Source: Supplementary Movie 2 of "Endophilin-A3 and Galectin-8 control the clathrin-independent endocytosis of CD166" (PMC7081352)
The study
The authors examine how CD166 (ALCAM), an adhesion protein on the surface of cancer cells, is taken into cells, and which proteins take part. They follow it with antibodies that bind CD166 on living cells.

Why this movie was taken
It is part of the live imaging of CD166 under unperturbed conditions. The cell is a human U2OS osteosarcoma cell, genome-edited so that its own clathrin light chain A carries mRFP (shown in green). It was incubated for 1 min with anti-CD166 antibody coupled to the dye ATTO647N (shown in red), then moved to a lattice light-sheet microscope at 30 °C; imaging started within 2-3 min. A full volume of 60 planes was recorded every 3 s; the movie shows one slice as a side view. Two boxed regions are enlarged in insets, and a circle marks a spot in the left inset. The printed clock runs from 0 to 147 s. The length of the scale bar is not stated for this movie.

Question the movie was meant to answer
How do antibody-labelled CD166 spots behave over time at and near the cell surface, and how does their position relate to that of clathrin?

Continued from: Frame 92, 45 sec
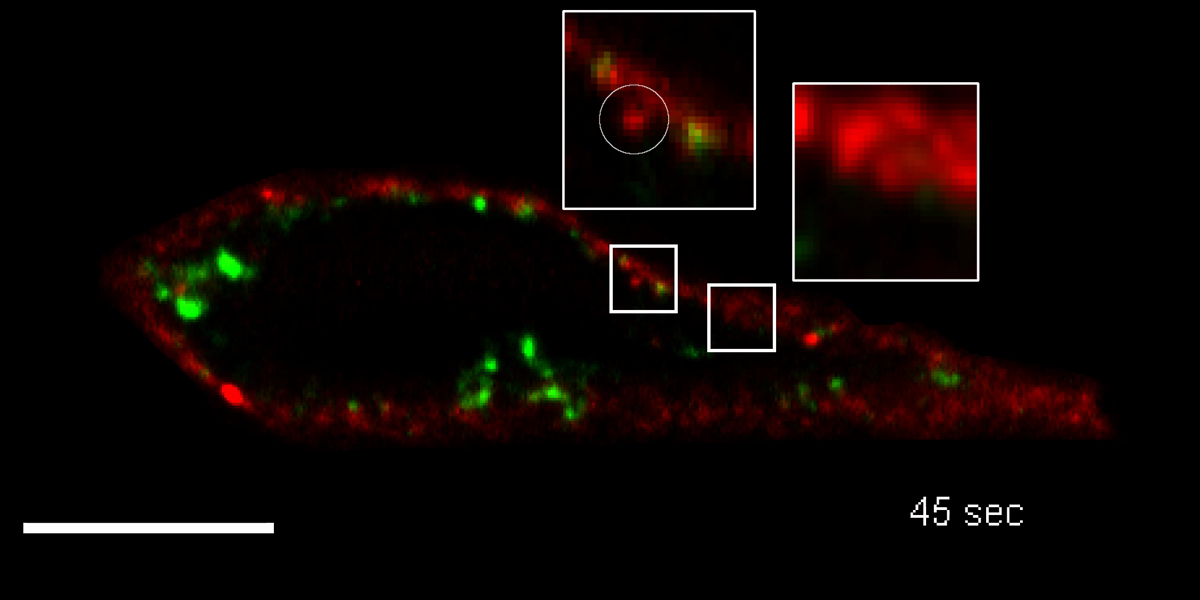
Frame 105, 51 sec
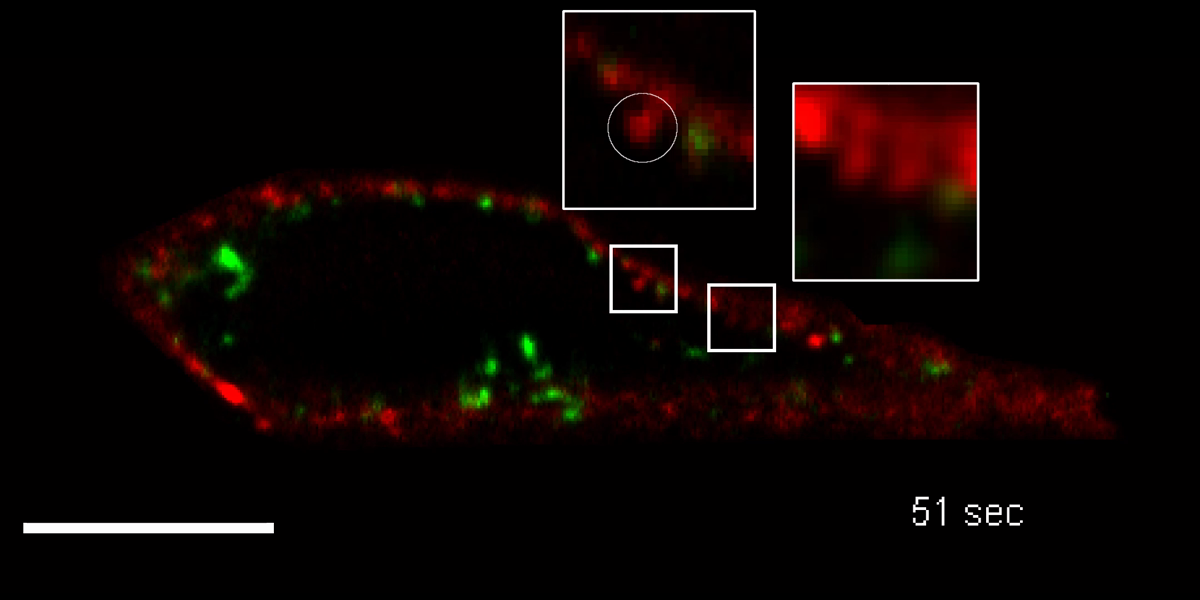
CD166 in the circled spot has become brighter and rounder, and remains just inside the plasma membrane without a clathrin coat. It was drawn out toward the rim at 48 s and compact again by 51 s, repeating the earlier stretch and recoil. It has continued to slide along the membrane, with little if any movement deeper. That still suits a bud on a flexible neck, or a vesicle loosely held beneath the surface.

The clathrin spot that had held its place above the nucleus since the start has faded out over 42-51 s, as has another beside the intense CD166 spot near the blunt end. Lifetimes of roughly 45 s fit coated pits, which average about 62 s on another cell type's upper surface (PMC2731173). CD166 overlapped both only as much as the surrounding rim, and no CD166 spot moved inward from either, so cargo uptake was not seen. The neighbouring clathrin structure farther from the nucleus flickered, with less CD166 over it by 51 s.

In the right-hand region, CD166 forms short inward projections, small folds or short tubules, still joined to the layer; clathrin touches the layer beside them but does not coat their tips. Near the blunt end, the clathrin bodies that surrounded a small CD166 signal have dispersed and that signal is gone.

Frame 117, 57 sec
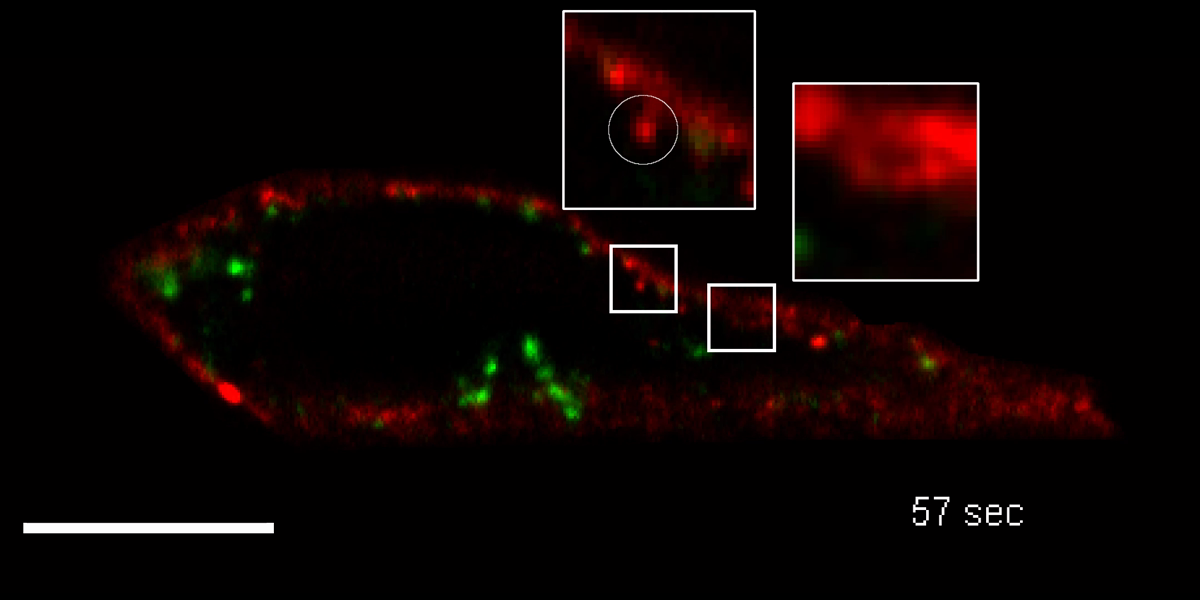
CD166 in the circled spot has again drawn out toward the plasma membrane and become compact, without gaining a visible clathrin coat. By 54 s it was stretched toward the rim; by 57 s it is smaller and round, with a dark gap, and at most slightly deeper than at 51 s. That small step is within its earlier jitter, so a bud on a flexible neck still fits as well as a loosely held vesicle. Clathrin on the neighbouring membrane farther from the nucleus faded, then partly returned, overlapping CD166 again; this weakens the coat-loss reading at 51 s.

In the right-hand region, the CD166 projections fused into the surface layer by 54 s, then left a dimmer centre by 57 s. They were therefore transient folds or clusters rather than committed tubules, and clathrin has left the layer's edge.

The clathrin spot that arrived above the nucleus at 45 s has gone by 57 s. About 10 s is short for a coated pit to form and internalise, so it was more likely a passing carrier or an abortive coat, or it left the slice; no CD166 spot moved inward there.

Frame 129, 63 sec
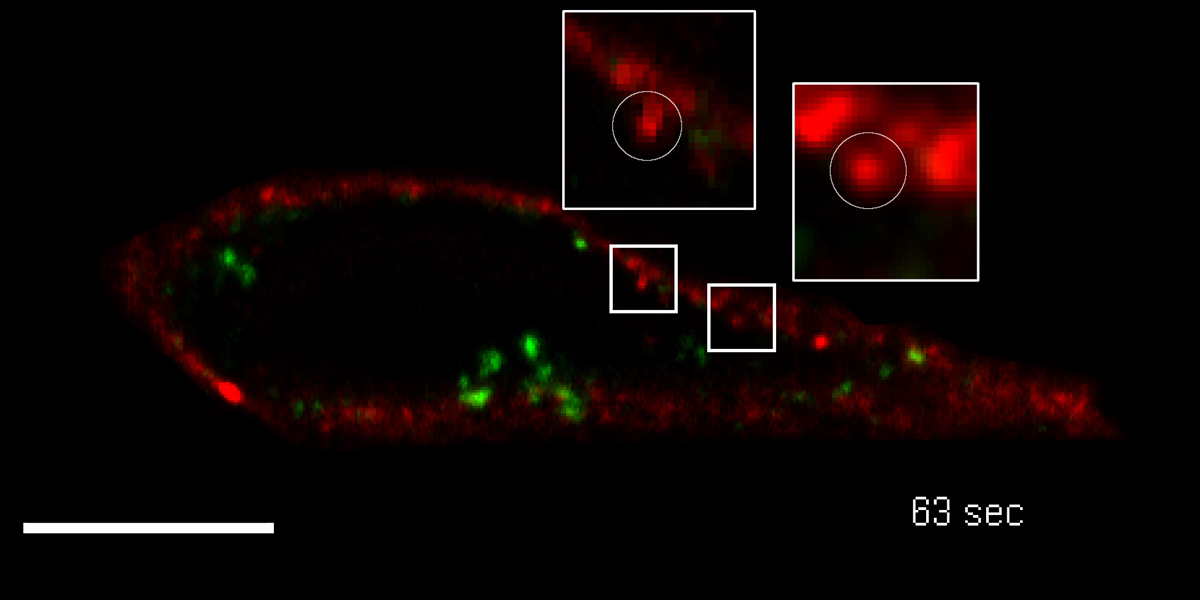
A second CD166 spot is now separating from the surface layer, in the right-hand region, where earlier clusters kept merging back. At 60 s it was a dim bulge on the inner edge of the CD166 layer, still joined to its neighbours. By 63 s it is brighter and round, with dimmer zones between it and the CD166-rich membrane. No clathrin lies on it, and the nearest traces are faint and deeper. A clathrin-independent bud fits, but clusters here have dissolved within seconds, and the spot has not yet moved deeper. The patch with a dimmer centre at 57 s, which I read as a transient fold or cluster, may have been its precursor.

The first circled CD166 spot has stretched toward the rim again and stayed elongated, still without a coat, which favours a tether over a free vesicle. Clathrin and CD166 on the neighbouring membrane both weakened. Toward the thin end of the cell, by contrast, a clathrin structure overlapping CD166 dimmed, then brightened, so CD166 in some coated pits remains possible.

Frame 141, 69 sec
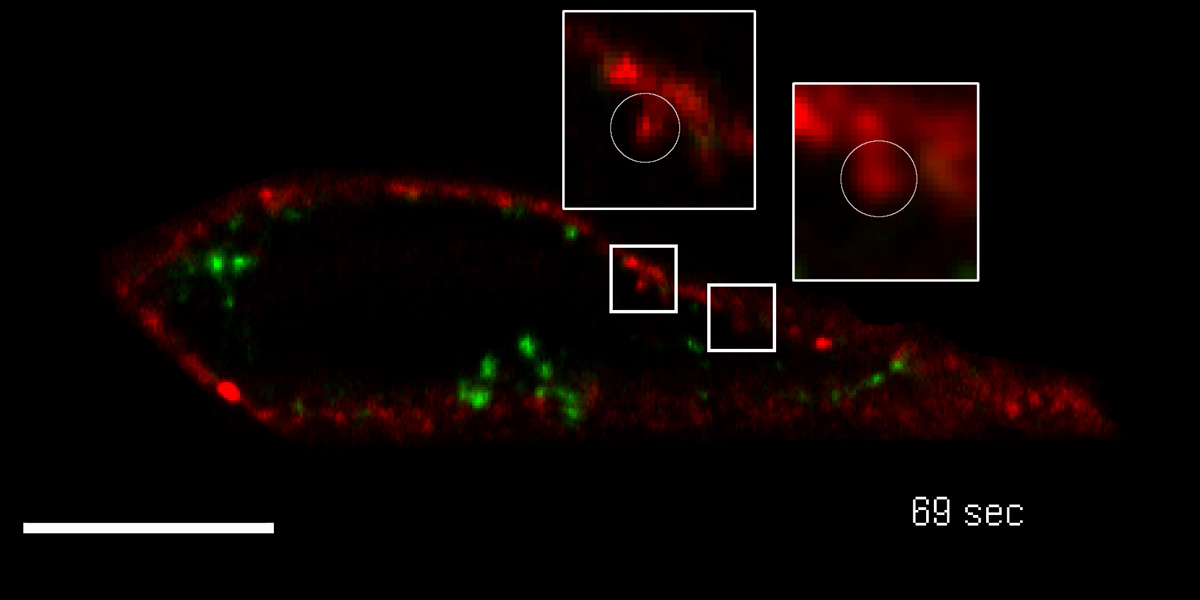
The second CD166 spot, in the right-hand region, is still linked to the surface layer, so the separation suggested at 63 s was not complete. By 66 s it had dimmed and stretched toward CD166-rich membrane; by 69 s it is rounder, broader and slightly deeper, with signal still reaching up to a cluster above it. A bud or short tubule being drawn inward fits, but a fold or blurring from a shift in focus could look the same. Clathrin faintly overlaps the neighbouring CD166, not this spot.

The first circled CD166 spot ran to the rim as a thin strand at 66 s, then became small and compact again, without a coat or net inward movement, so a tether still fits best. Clathrin beside it brightened briefly.

Toward the thin end, the clathrin structure that overlapped CD166 slid inward, largely losing that overlap, and now lies at the end of a row of puncta. This suggests a mobile carrier and weakens my coated-pit reading.

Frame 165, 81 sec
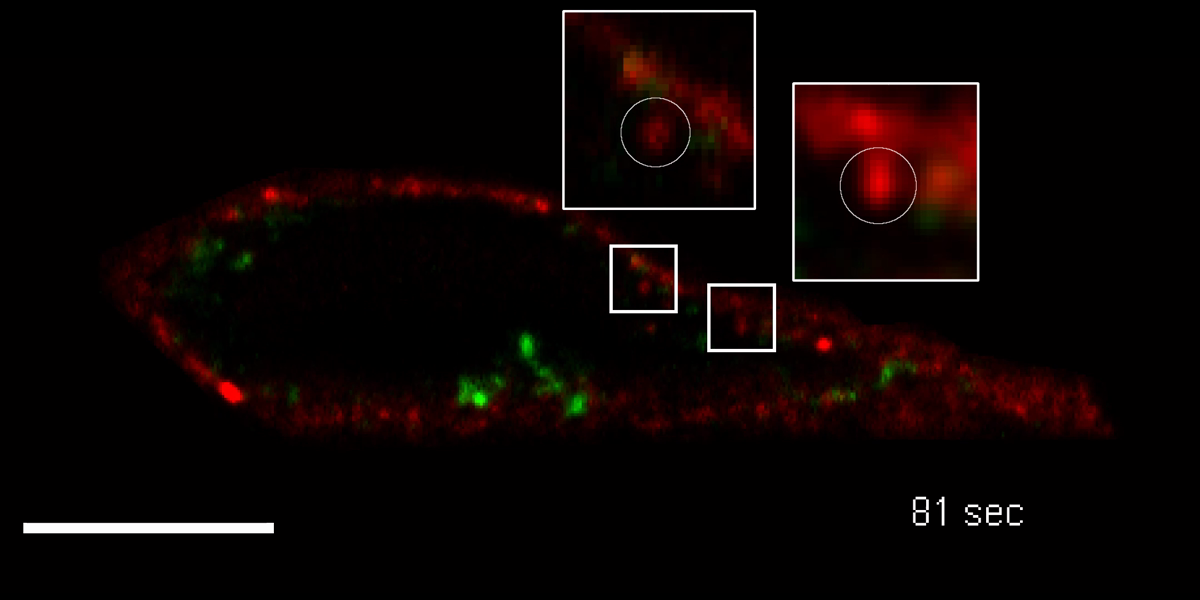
The second CD166 spot, in the right-hand region, is now the stronger candidate for a vesicle being drawn off the plasma membrane. It was dim and merged with the surface layer at 72 s, then formed an inward-pointing finger still joined at its outer end through 78 s. By 81 s it is brighter, narrower and slightly deeper, with dimmer signal between it and the layer. This order fits a bud or short tubule whose neck is narrowing, but the gap is not fully dark, so scission is unproven. Clathrin has appeared on and beneath a neighbouring CD166 cluster, while this spot has none visible.

The first circled spot remained uncoated and slid farther along the membrane. By 81 s it is dimmer and rounder, with a clear gap. It has not visibly reconnected to the rim since 66 s, so the tether I favoured is less certain. A faint CD166 spot deeper in the cytoplasm below it could be an earlier carrier; its origin was not seen.

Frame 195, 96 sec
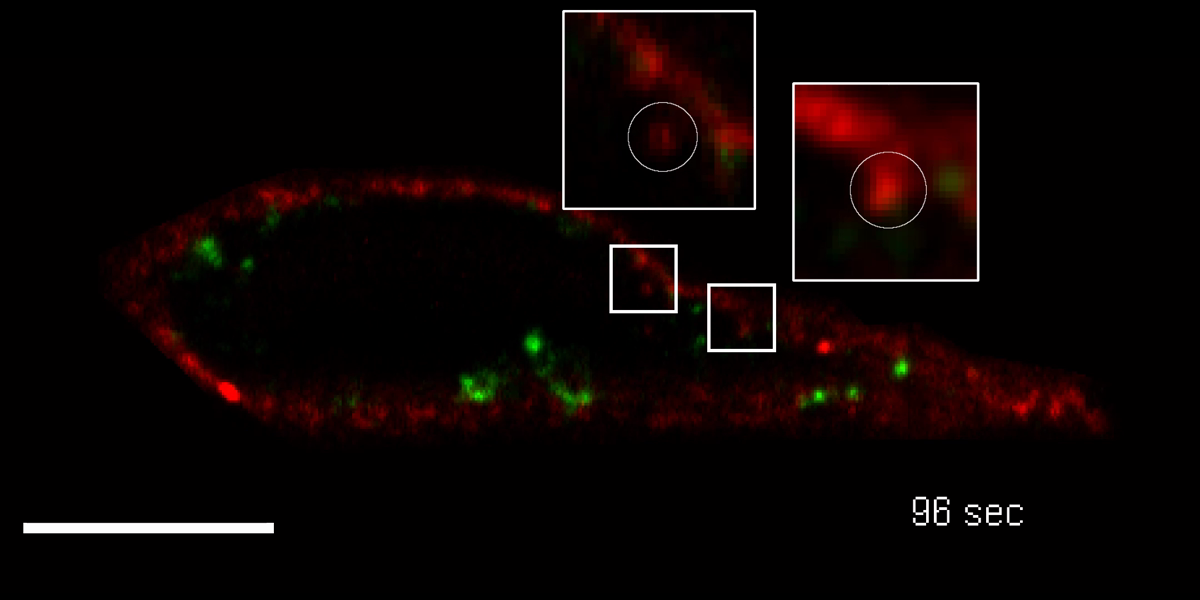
CD166 in the second spot, in the right-hand region, has moved about one spot width deeper since 60 s and now looks close to separating from the surface layer, with clathrin arriving on it as it does so. It was broad and dim at 84 s, rejoined the layer by 87 s, then became compact and bright at the layer's inner edge by 90 s. By 96 s it is round, with only weak signal bridging to the layer, so a neck may have been cut or become too thin to see. Clathrin appeared beside it at 90 s, overlapped it at 93 s and was weaker, but still present on its inner side, at 96 s. My description of this spot as clathrin-free therefore no longer holds. A coat assembling on the bud would fit, as would a clathrin-bearing carrier touching it; CD166 stayed steady while clathrin changed, so the two were not simply leaving the slice together. The contact is too recent to choose between them.

The first circled spot stayed dim, uncoated and apart from the rim throughout, drifting slightly deeper. With no visible reconnection for about 30 s, a free vesicle is now likelier than a tethered bud.

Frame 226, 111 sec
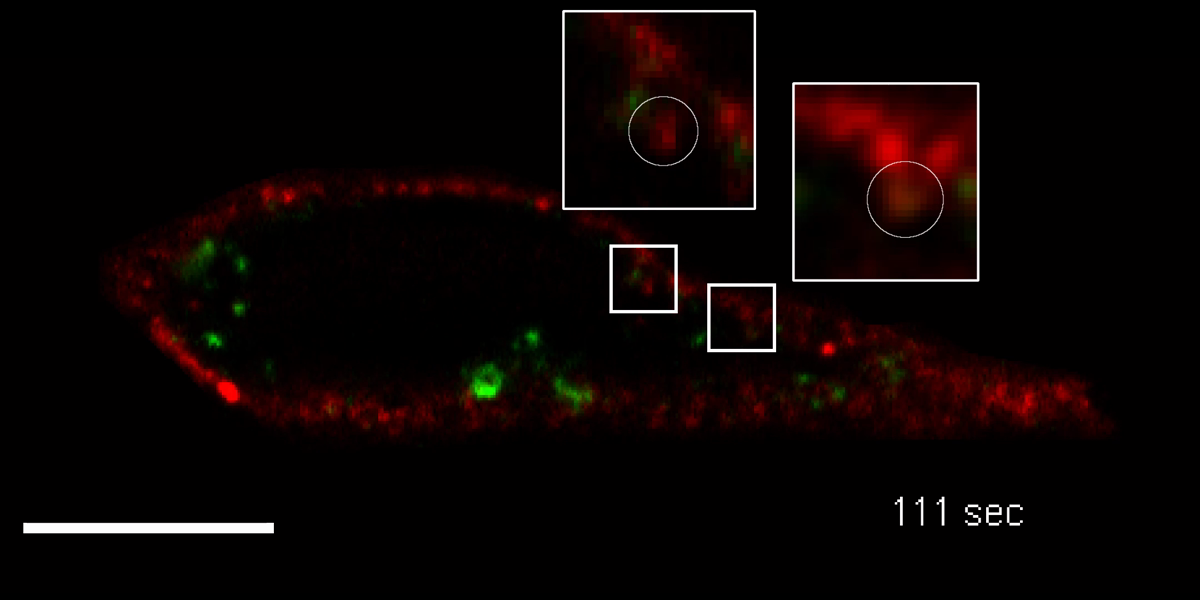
CD166 in the second spot, in the right-hand region, now travels with clathrin, which has stayed on it since 93 s. The overlap was strongest at 99 s and weaker through 105 s while CD166 hardly changed place; the two then shifted together along the membrane by 111 s. This fits a coated pit or vesicle carrying CD166. Clathrin became prominent only after the bud had formed, and it lies a little to the cytoplasmic side, so a clathrin-bearing endosome touching or fusing with it could look similar. Both signals dimmed by 108 s and remained weak and overlapping at 111 s. Uncoating would remove clathrin but spare CD166, so partial exit from the slice is likelier. CD166-rich membrane again lies against the spot, so scission is still unproven.

The first circled spot remained dim and compact, and its distance from the cell's edge has grown further since 96 s, partly because the membrane beside it lies farther out. Clathrin appeared beside it by 111 s, not on it, so it still favours an uncoated carrier. The two spots may therefore represent different uptake routes for CD166.

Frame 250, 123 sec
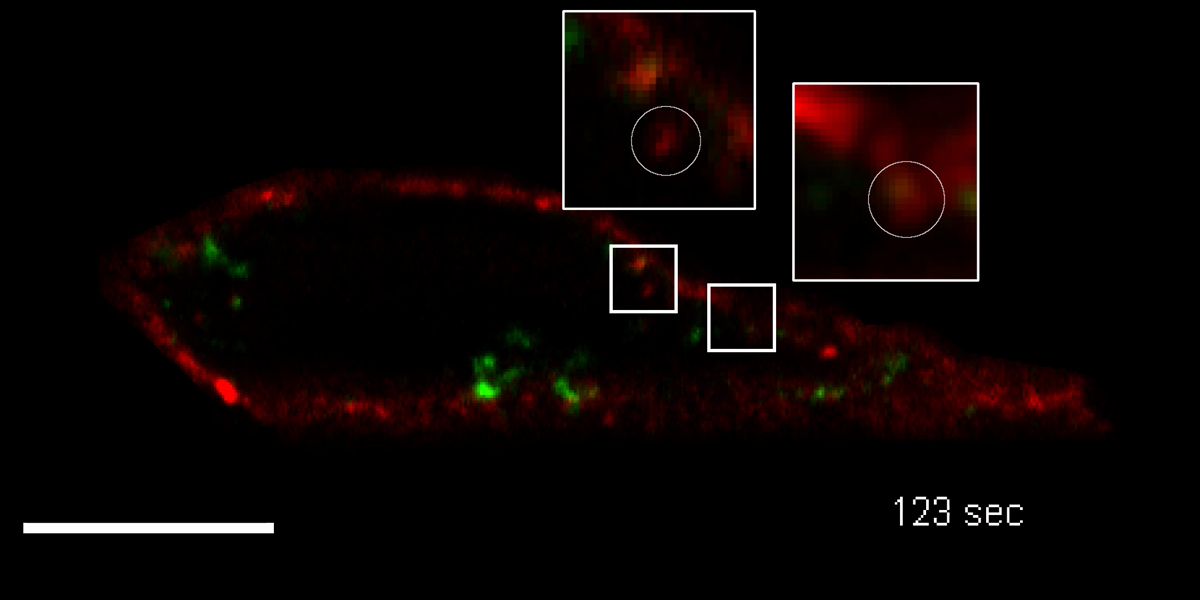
CD166 in the second spot keeps its association with clathrin, which has now lasted about 30 s since 93 s, too long for chance passing and well within a coated pit's lifetime. The two signals do not coincide fully: at 117-120 s clathrin sat on the side of the spot toward the nucleus and CD166 on the other, about half a spot width apart, before they blurred together again by 123 s. A complete coat should overlap its cargo, so this could be a partial coat or a clathrin-bearing endosome touching or carrying CD166; a slice that cuts a pit off-centre could also separate them. The CD166-rich membrane pressed against the spot until 120 s has thinned beside it by 123 s, so it looks more separate, but the spot has not moved deeper.

The first spot remains dim, compact and clathrin-free, drifting only slightly deeper, which still favours an uncoated carrier. Clathrin seen beside it at 111 s did not stay. By 123 s CD166 and clathrin overlap brightly on the rim above it, possibly a coated pit, though this appeared within 3 s.

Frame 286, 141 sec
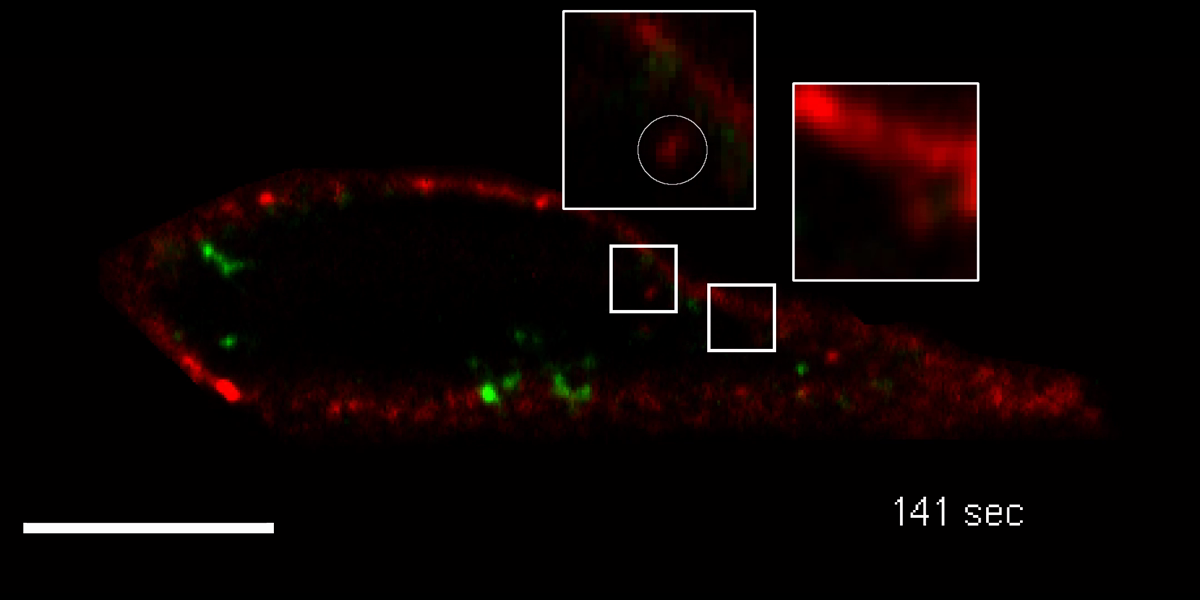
CD166 in the second spot is no longer traceable as a separate carrier, so its uptake remains unproven. Its signal and clathrin faded together through 126-129 s, more like the spot leaving the slice than uncoating, which should spare CD166. By 132 s a broad CD166 bulge joined to the surface layer filled that place, and by 141 s only a faint inward projection remains, with weak clathrin beside it. The spot may have left the slice, merged back or been hidden by a fold; the greater separation I noted at 123 s did not last.

The first spot has persisted, dim, compact and apart from the rim, drifting slightly deeper still. A clathrin structure flared between it and the rim at 138 s and had nearly faded by 141 s, without coating it. Its long isolation still favours an uncoated carrier, although scission itself was not resolved.

Elsewhere, a clathrin structure without CD166 appeared beneath the layer at 129 s and moved toward the nucleus by 135 s, as a mobile carrier would.

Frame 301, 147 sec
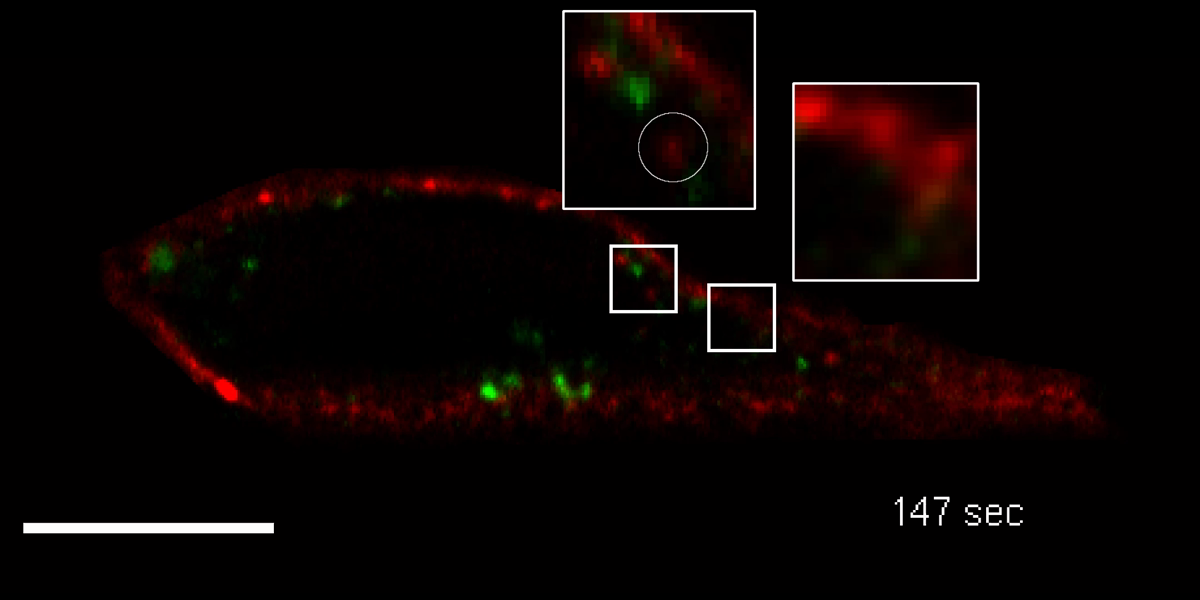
CD166 in the first circled spot ends the recording as it has been for over a minute: compact, apart from the plasma membrane and without a visible clathrin coat. It has dimmed further without clearly moving deeper in these last seconds, though it now lies about one spot width farther from the cell's edge than before 66 s. Repeated stretching toward the rim, then lasting and widening separation, best fits clathrin-independent uptake. The spot was present from the start, so its formation was missed, and neither scission nor delivery to an endosome was seen. Clathrin signal across the cell has also weakened by over 40%, probably by bleaching, so a faint late coat would be harder to detect.

A new CD166 spot appeared faintly inside the neighbouring rim at 144 s and brightened by 147 s. Clathrin strengthened beside it, not over it. Both probably moved into the slice, since no bud preceded them.

In the right-hand region, CD166 drew back toward the surface layer by 144 s, then reached inward again by 147 s, with clathrin overlapping its inner end and extending deeper. Contact with a clathrin-bearing endosome or a coated pit could explain this; whether this is the earlier second spot is unclear. CD166 in this cell therefore meets clathrin at times, but the clearest uptake candidate showed no coat while it was watched.

